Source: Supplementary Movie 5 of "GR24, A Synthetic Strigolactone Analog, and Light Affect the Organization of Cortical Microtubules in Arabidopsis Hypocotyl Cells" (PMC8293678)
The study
The authors grow Arabidopsis seedlings in light/dark cycles or in darkness, with or without the synthetic strigolactone GR24 or the strigolactone biosynthesis inhibitor TIS108. They examine hypocotyl growth and the cortical microtubules of hypocotyl epidermal cells in wild type (Col-0) and in max2-1, a strigolactone-insensitive mutant.

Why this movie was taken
It is the mock (solvent only, dilute acetone) condition for max2-1, one of a series of movies covering both genotypes and all treatments. It shows epidermal cells in the middle part of the hypocotyl of a living, dark-grown, 4-day-old seedling. Green is GFP-MBD, a microtubule-binding domain fused to GFP, which labels microtubules. Single panel, structured illumination microscopy (SIM). The printed clock runs from 0 to 553 s over 30 frames, about 19 s apart; the paper gives about 0.4 frames per second for acquisition, so the file may be subsampled. Scale bar 10 µm.

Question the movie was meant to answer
How do individual cortical microtubules change in length over time in max2-1 cells without added GR24 or TIS108?

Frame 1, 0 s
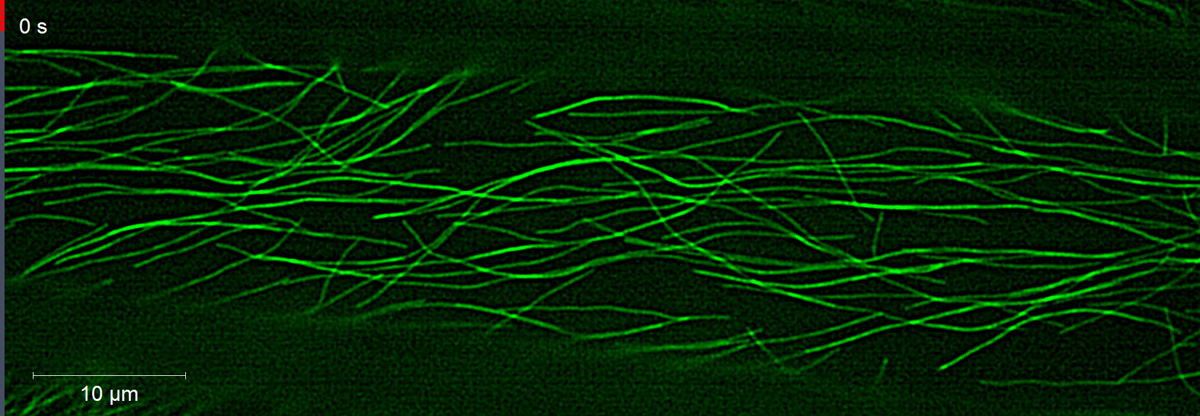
In this max2-1 hypocotyl epidermal cell, the cortical array is mostly aligned along what is probably the cell's long axis, with a minority of oblique microtubules crossing it. Cortical microtubules are tubulin polymers held against the inside of the plasma membrane. In other work on plant cells, their plus ends alternate between growth and rapid shrinkage while minus ends stay stable or slowly lose subunits. New microtubules often branch from old ones, katanin severs them at branch points and crossovers, and shallow encounters zip them into bundles. The array guides cellulose synthase, so transverse arrays favour elongation, whereas longitudinal ones are common where elongation is slowing, as may be the case in this mid-hypocotyl region.

GFP-MBD labels the whole lattice, so length can be followed, but polarity must be inferred from how ends behave. Brighter stretches where filaments merge are probably bundles; thin, dimmer ones may be single microtubules. Several free ends lie in open cortex, including in the close-up, and these are the best places to measure length, though one frame cannot say which are growing or shrinking.

Lacking MAX2, the F-box protein of strigolactone signalling, and given only solvent, this cell provides the mutant's baseline dynamics for comparison with GR24 and TIS108.

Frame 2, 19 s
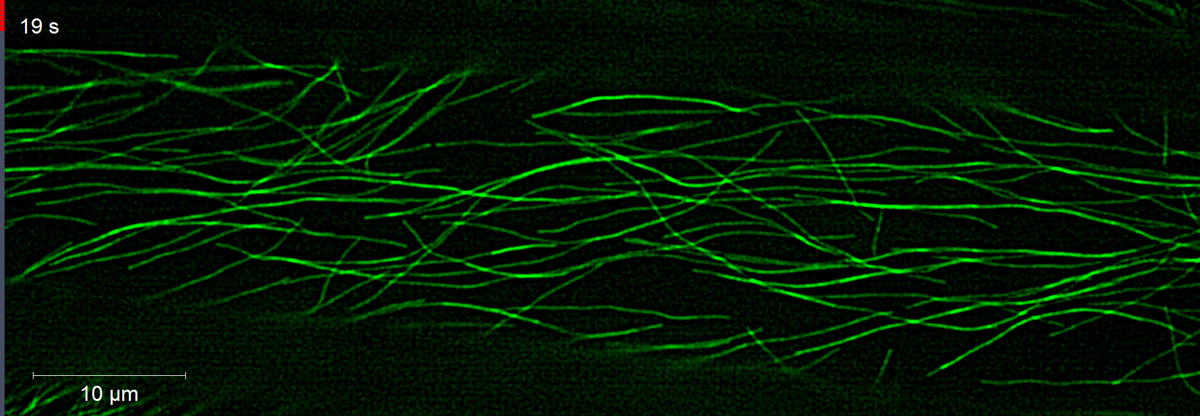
Over these 19 s, individual microtubules change length while the array keeps its arrangement: most bundles stay in place, as expected for polymers tethered to the plasma membrane. Several free ends advance. The tip in open cortex near the cell's right-hand portion lengthens by about 0.7 µm. Just below, the end of a curved microtubule extends a similar distance to meet an oblique one. A third tip nearby also advances. These rates, roughly 2 µm per minute, fit plus-end polymerisation, probably GTP-tubulin addition. Sliding is less likely, since neighbouring filaments and crossovers stay put.

Losses are larger. In the right-hand cortex, an oblique microtubule spanning the gap between two bundles loses about 3.7 µm and leaves the gap empty. Along the lower cell edge, another retracts about 2 µm. Both probably depolymerised after catastrophe, at up to 12 µm per minute.

In the left-central cortex, a transverse branch just over 1 µm long appears on the side of an oblique bundle, perhaps newly nucleated there, though a filament landing from the cytoplasm would look the same. Growth, loss and perhaps birth therefore coexist in this untreated mutant cell, consistent with dynamic instability that does not require MAX2.

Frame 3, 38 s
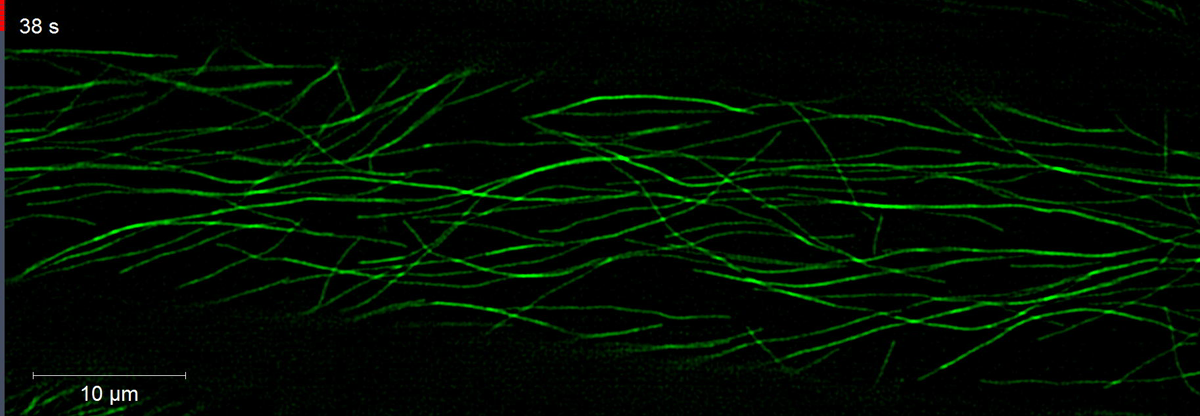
One microtubule in the right-hand cortex has probably undergone catastrophe, losing several micrometres of polymer in 19 s. It had overlapped its neighbour; now it ends in open cortex roughly 5 µm back from what was probably its former tip, while the rest holds position. The bright overlap has dimmed to single-strand level but the neighbour persists, so this was a loose crossing or bundle from which one member could shrink alone. The average, at least 15 µm per minute, fits plus-end depolymerisation after loss of the GTP-tubulin cap. Katanin severing at the crossing could have started it, but no leftover fragment is visible on the far side.

The same happens in the left-central cortex: one microtubule leaves the bundle it had joined, losing about 6.5 µm from its left end, while its partner and its own right-hand part stay in place.

Elsewhere, ends keep growing slowly: the curved tip, the upper tip and three others, some pointing in opposite directions, each add about 0.4–0.8 µm (1–2.5 µm per minute). Without MAX2, slow growth and fast shrinkage thus occur side by side, while the array keeps its overall alignment.

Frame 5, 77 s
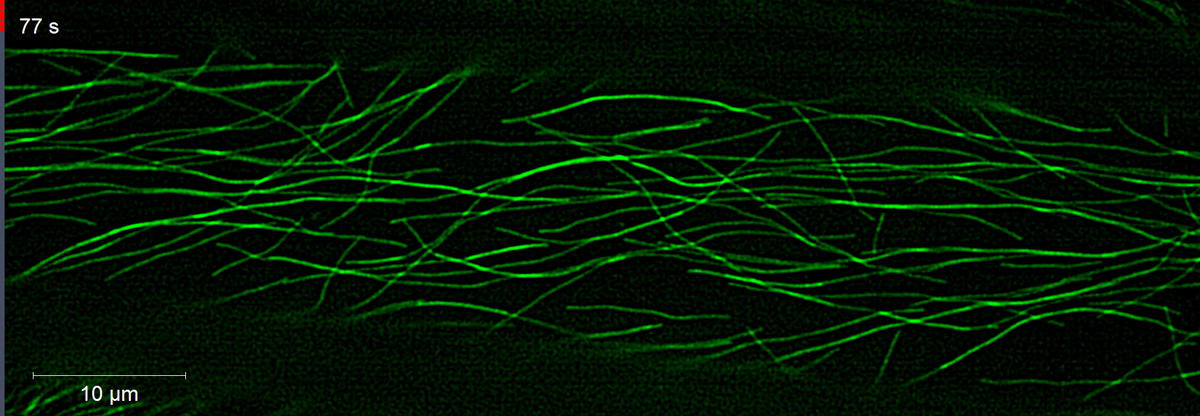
Several microtubules in this max2-1 cell switch state within 39 s, which shows dynamic instability in single filaments. The longest to go is a longitudinal one nearly 11 µm long beneath the upper arc: it loses about 3.4 µm from its left end by 58 s and 5.6 µm more by 77 s, leaving only a short right-hand remnant. Loss from one end at 10–17 µm per minute fits plus-end depolymerisation after catastrophe. In the right-hand cortex, an oblique microtubule beneath the arched bundle adds about 0.4 µm, then loses over 4 µm by 77 s, and a transverse one nearby loses over 2 µm.

Loss need not run to completion. On the left, an oblique end retracts about 3 µm by 58 s, then regains about 0.5 µm, probably a rescue. Along the lower edge, a microtubule separates from its neighbour by 58 s, but the remaining 10 µm or so stays.

Most growing tips, including the curved one and both ends of the upper arc, still extend at about 2 µm per minute. One exception stands out: the transverse branch at left-centre, paused at a longitudinal filament at 58 s, reaches more than 4 µm further by 77 s. That is far faster than any neighbour, so part of it may have been off the membrane and then settled onto the cortex.

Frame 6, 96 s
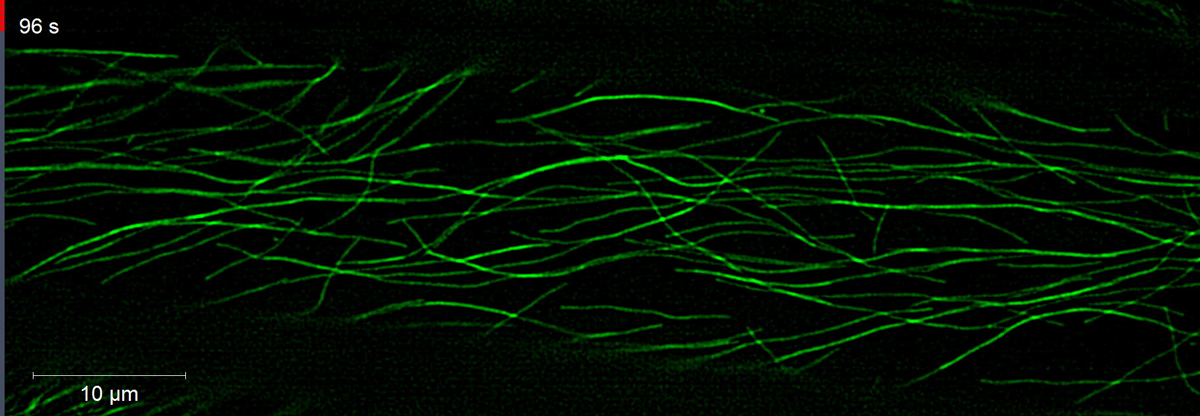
In this interval one short oblique microtubule in the right-hand cortex, about 3.5 µm long and with no neighbour to shelter it, disappears almost entirely. Its upper end had been the growing one; now only a faint stub under 1 µm remains at its lower end, close to the haze at the cell edge, while the filaments around it stay sharp, so loss of focus is unlikely. Catastrophe at the upper plus end and shrinkage nearly to the minus end, without rescue, is the likeliest cause; detachment from the membrane is possible. Beneath the upper arc, another oblique microtubule loses about 3 µm from its upper end while its lower part holds position, probably another plus-end catastrophe.

Close by, polymer is still being added. Two tips advance about 0.5–0.7 µm, and a third grows a similar distance until it touches the rising bundle below. In other work, shallow encounters often lead to zippering and steeper ones to crossover or catastrophe; the outcome here is not yet visible. The longitudinal bundles stay in place, so the array persists while individual members turn over.

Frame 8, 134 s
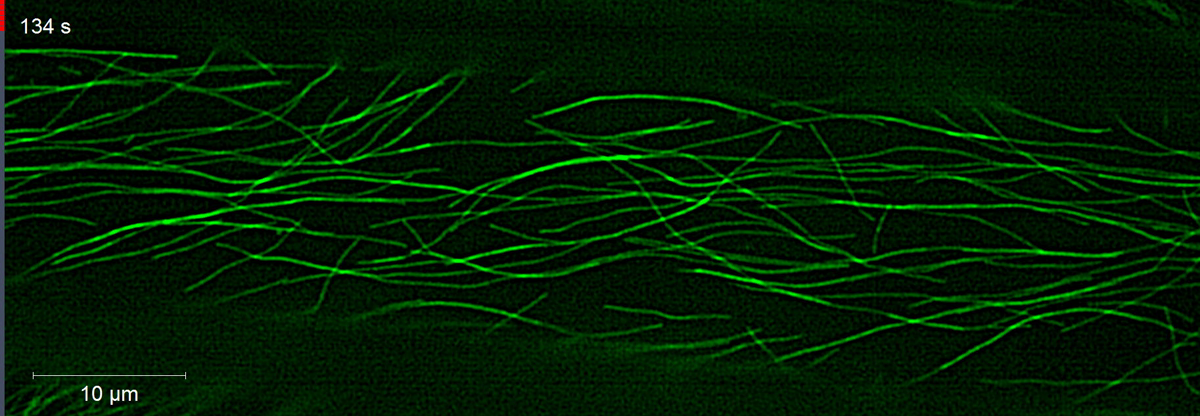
Growth continues at a steady pace in this max2-1 cell while several ends switch abruptly to shrinkage. The largest losses come by 134 s. In the right-hand cortex, a longitudinal end beside the rising bundle, already withdrawn about 2 µm by 115 s, loses more than 6 µm further. In the left-central cortex, the transverse branch, about 6 µm long and unchanged in extent at 115 s, vanishes completely. Both exceed 18 µm per minute, so catastrophe and depolymerisation are likely, though the branch could have detached.

Along the lower edge, one free microtubule adds about 0.4 µm by 115 s, then loses over 3 µm from the same end while its other end stays put. A nearby oblique end loses nearly 2 µm, then regains about 0.4 µm, probably a rescue. The upper arc's left end, growing earlier, has withdrawn about 2 µm while its right end still advances, so the two ends change state independently.

In the right-hand cortex, a curved microtubule grows until it meets a longitudinal bundle at roughly 25°. In other work such shallow encounters favour zippering, but the outcome is not yet clear. Just below, a microtubule lengthens at its left end only; its still right end is probably the minus end.

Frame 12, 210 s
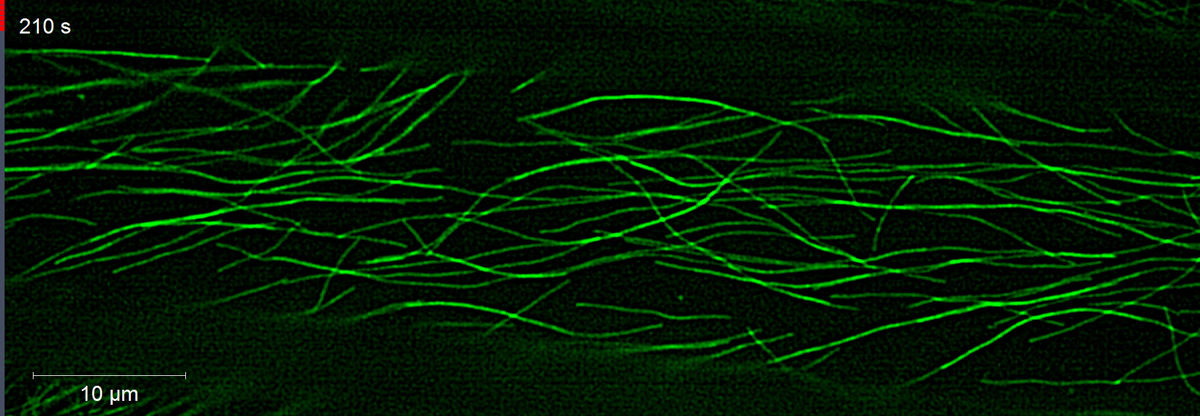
The microtubule that met a longitudinal bundle at a shallow angle crosses it instead of zippering: its tip emerges by 172 s, then advances about 2 µm in all to reach the next filament. The short transverse microtubule nearby regrows upward through another bundle at a similar rate of about 2 µm per minute, so bundles in this max2-1 cell do not necessarily block or capture growing ends.

Crossovers also seem to be where polymer is cut. In the lower right cortex, one strand of an X-shaped crossing is continuous until 172 s, yet by 191 s a 2 µm gap sits at the crossing, widening to nearly 9 µm by 210 s, while the other strand stays intact. Katanin severing is the probable cause, since loss runs both ways from the crossing and so likely involves a new plus end and an unprotected minus end.

Elsewhere, a longitudinal tip loses over 4 µm between 153 and 172 s, slows, then nearly stops, probably a catastrophe followed by a pause.

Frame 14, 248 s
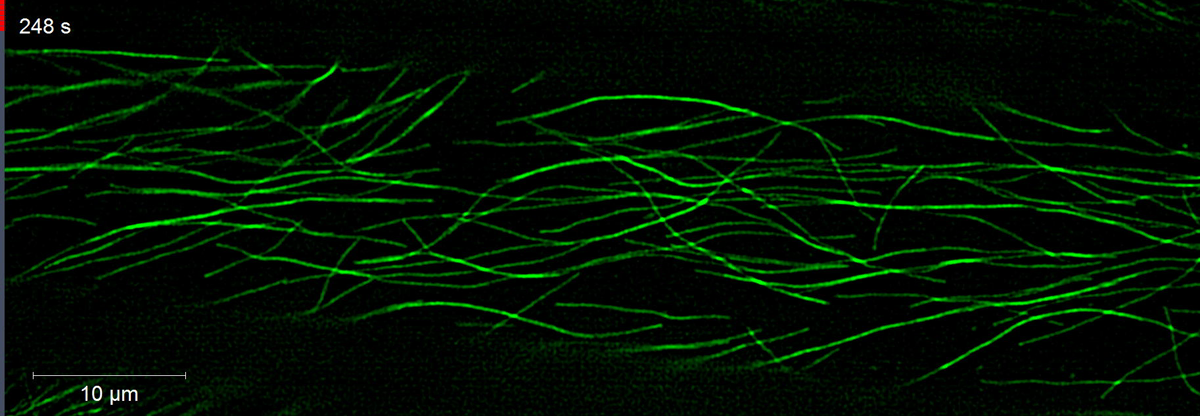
This max2-1 cell again shows that crossing a neighbour does not secure a microtubule's growth. In the left-central cortex, an oblique end passes about 1 µm beyond a longitudinal filament by 229 s, then retracts nearly 2 µm, back past the crossing, by 248 s. Plus-end catastrophe soon after crossing is likely; the crossed filament stays intact. At lower right, a steeper end meets a longitudinal microtubule and emerges over 1 µm beyond it, still growing.

Two larger losses come between 229 and 248 s. A longitudinal microtubule below the central bundles loses about 2.2 µm from its left end, and a short oblique one in the right-hand cortex, about 2 µm long by then, disappears. Near the upper cell edge, another oblique filament nearly 3 µm long also vanishes, probably by depolymerising, although haze there makes focus loss possible.

Shrinkage can also reverse: a longitudinal end in the left-central cortex loses about 1 µm, then regains roughly half, probably by rescue. The upper arc's left end, which had withdrawn earlier, now advances about 1.4 µm, as does the left end of the free lower-edge microtubule, whose right end is static, probably the minus end. The array's overall alignment persists.

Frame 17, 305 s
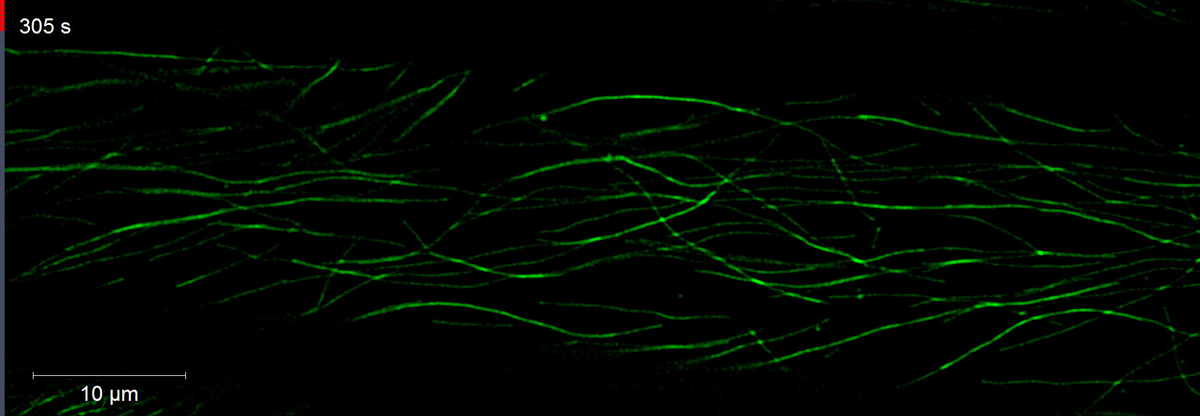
The short transverse microtubule that had regrown upward through a bundle collapses again: still long at 286 s, it is a stub just under 2 µm at its lower end by 305 s, most likely after plus-end catastrophe. Along the lower edge, an oblique microtubule about 7 µm long shrinks from its upper end, back through a crossing, and is gone by 305 s. In the left-central cortex, the oblique end that had just retreated from its crossing goes on shrinking, losing about 5 µm by 267 s and at least 2.5 µm more by 286 s. On the left, a bundle stretch of nearly 3 µm drops to single-strand brightness by 267 s, so one member probably depolymerised beside a surviving partner.

Addition continues at about 2 µm per minute at several tips, and one in the right-hand cortex reaches a bundle by 305 s. At lower left, a tip comes into view from the hazy cell edge by 267 s and lengthens by about 0.5 µm per frame to 286 s; it is probably a filament growing inward from out of focus.

The whole field dims at 305 s, probably from imaging or display scaling, so faint filaments there cannot be counted as lost. The main bundles keep their positions, and the array persists.

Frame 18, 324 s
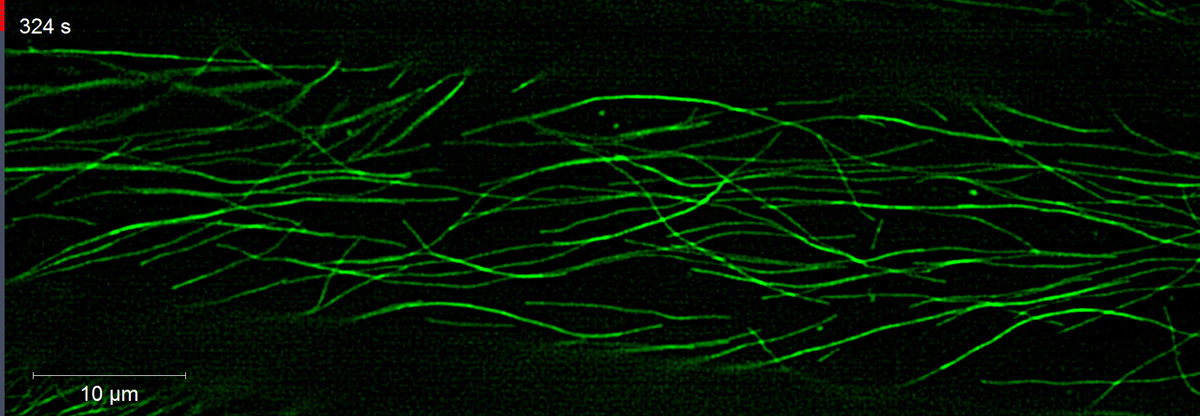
With signal back to its earlier level, nearly all the faint filaments reappear in their former places, so the dimming at 305 s was not a wave of depolymerisation, and the array of this max2-1 cell is intact.

Two real losses stand out because the image is brighter than before. At lower right, the oblique microtubule beneath the arched bundle, whose lower end had been advancing steadily, loses about 4 µm from that end. At roughly 13 µm per minute, plus-end catastrophe is likely. At lower left, the short filament that had emerged near the hazy cell edge is gone; it probably shrank back, though detachment or a move out of focus could look the same.

Elsewhere, ends appear to have gained polymer. In the left cortex, an oblique tip extends about 0.8 µm and a longitudinal one a similar distance, both still in open cortex. The transverse stub in the right-hand cortex regains roughly 0.5 µm at its upper end, probably after rescue. Because faint tips may have been hidden at 305 s, these gains are upper estimates.

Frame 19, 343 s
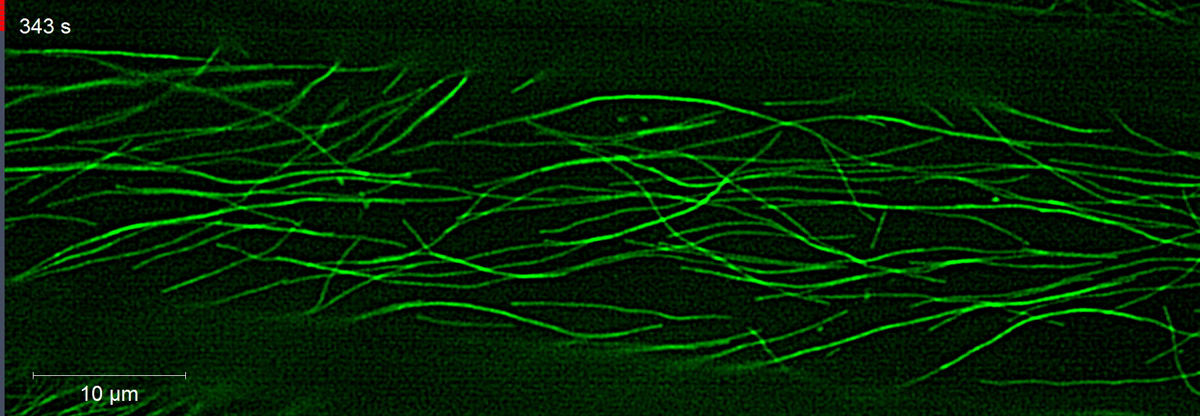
Fast depolymerisation works on two oblique microtubules at lower right, while the bundles beside them stay in place. The one beneath the arched bundle, already cut back in the previous interval, loses at least 3 µm more and now stops at or just above the arch. Nearby, another retracts about 4 µm, back toward its crossing with a steep microtubule. At 9–13 µm per minute or more, plus-end catastrophe is likely for both; the first has shrunk from the end that had been growing, so severing is not needed to explain it. Display background has risen, so dimming is an unlikely cause.

Near the upper left cell edge, a longitudinal microtubule loses about 3 µm from its right end, and the oblique one it had met, about 4 µm long, disappears, although haze there leaves focus loss possible.

Smaller losses also occur: an oblique tip that touched a longitudinal bundle withdraws about 0.6 µm. The bundle's own left end gains roughly 0.7 µm.

Elsewhere in this max2-1 cell, several free ends at lower left and along the lower edge add 0.6–0.9 µm. The transverse stub's upper end gains another 0.6 µm or so, supporting rescue.

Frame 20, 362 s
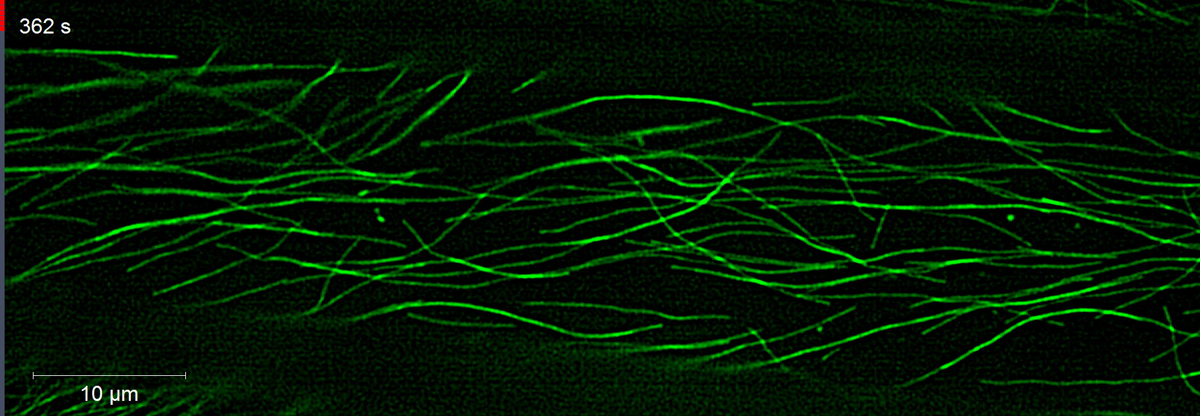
Rescue has turned shrinkage back into growth at lower right: the oblique microtubule that had shrunk back to the arched bundle shows a short spur beyond it again, about 0.4 µm long. How far the end had retreated within or above the arch cannot be seen, so the full gain is uncertain. Regrowth from the end that shrank fits a plus end that suffered catastrophe rather than severing. The other shortened microtubule does not recover in the same way.

Near the upper left cell edge, the longitudinal microtubule loses a further 2 µm or so from its right end and stops exactly where its bright, probably bundled, stretch begins. That stretch keeps its brightness, so shrinkage probably paused or was rescued where the partner starts. A short curved end in the right-hand cortex withdraws about 1.3 µm, and the free lower-edge microtubule withdraws about 0.8 µm on the left, its first retreat after a long growth phase.

Several tips, including those at lower left and the transverse stub's upper end, add about 0.4–0.8 µm, while others remain still. Bright puncta shift position between fixed microtubules, so they are probably mobile cytoplasmic bodies rather than new polymers.

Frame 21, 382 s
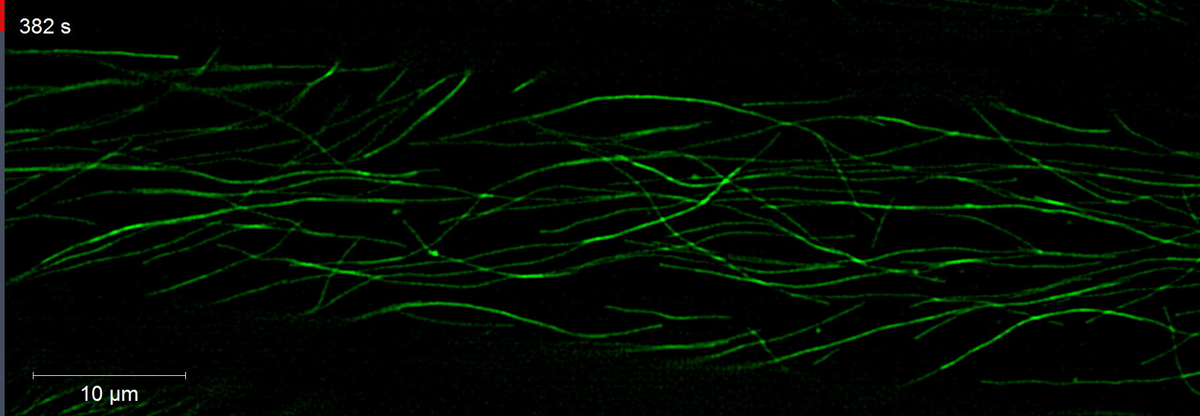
Catastrophe has struck the free microtubule along the lower cell edge: it loses about 5 µm from its left end, while its right end stays put and the remaining 8 µm or so is still sharp. Loss from one end at roughly 16 µm per minute fits plus-end depolymerisation and suggests the right end is the stable minus end. The background is lower now, but equally faint filaments nearby remain visible, so dimming is unlikely to explain it. Severing with rapid loss of the left piece is possible.

Just above, the left end of a microtubule merging into a longitudinal bundle gains about 0.7 µm, near the usual 2 µm per minute, and several neighbouring ends do not move. The curved end in the right-hand cortex that had withdrawn now advances about 0.5 µm, still in open cortex, probably after rescue. At lower right, the spur beyond the arched bundle lengthens by about 0.8 µm, so its rescue holds, and the transverse stub also keeps lengthening. The max2-1 array again keeps its alignment.

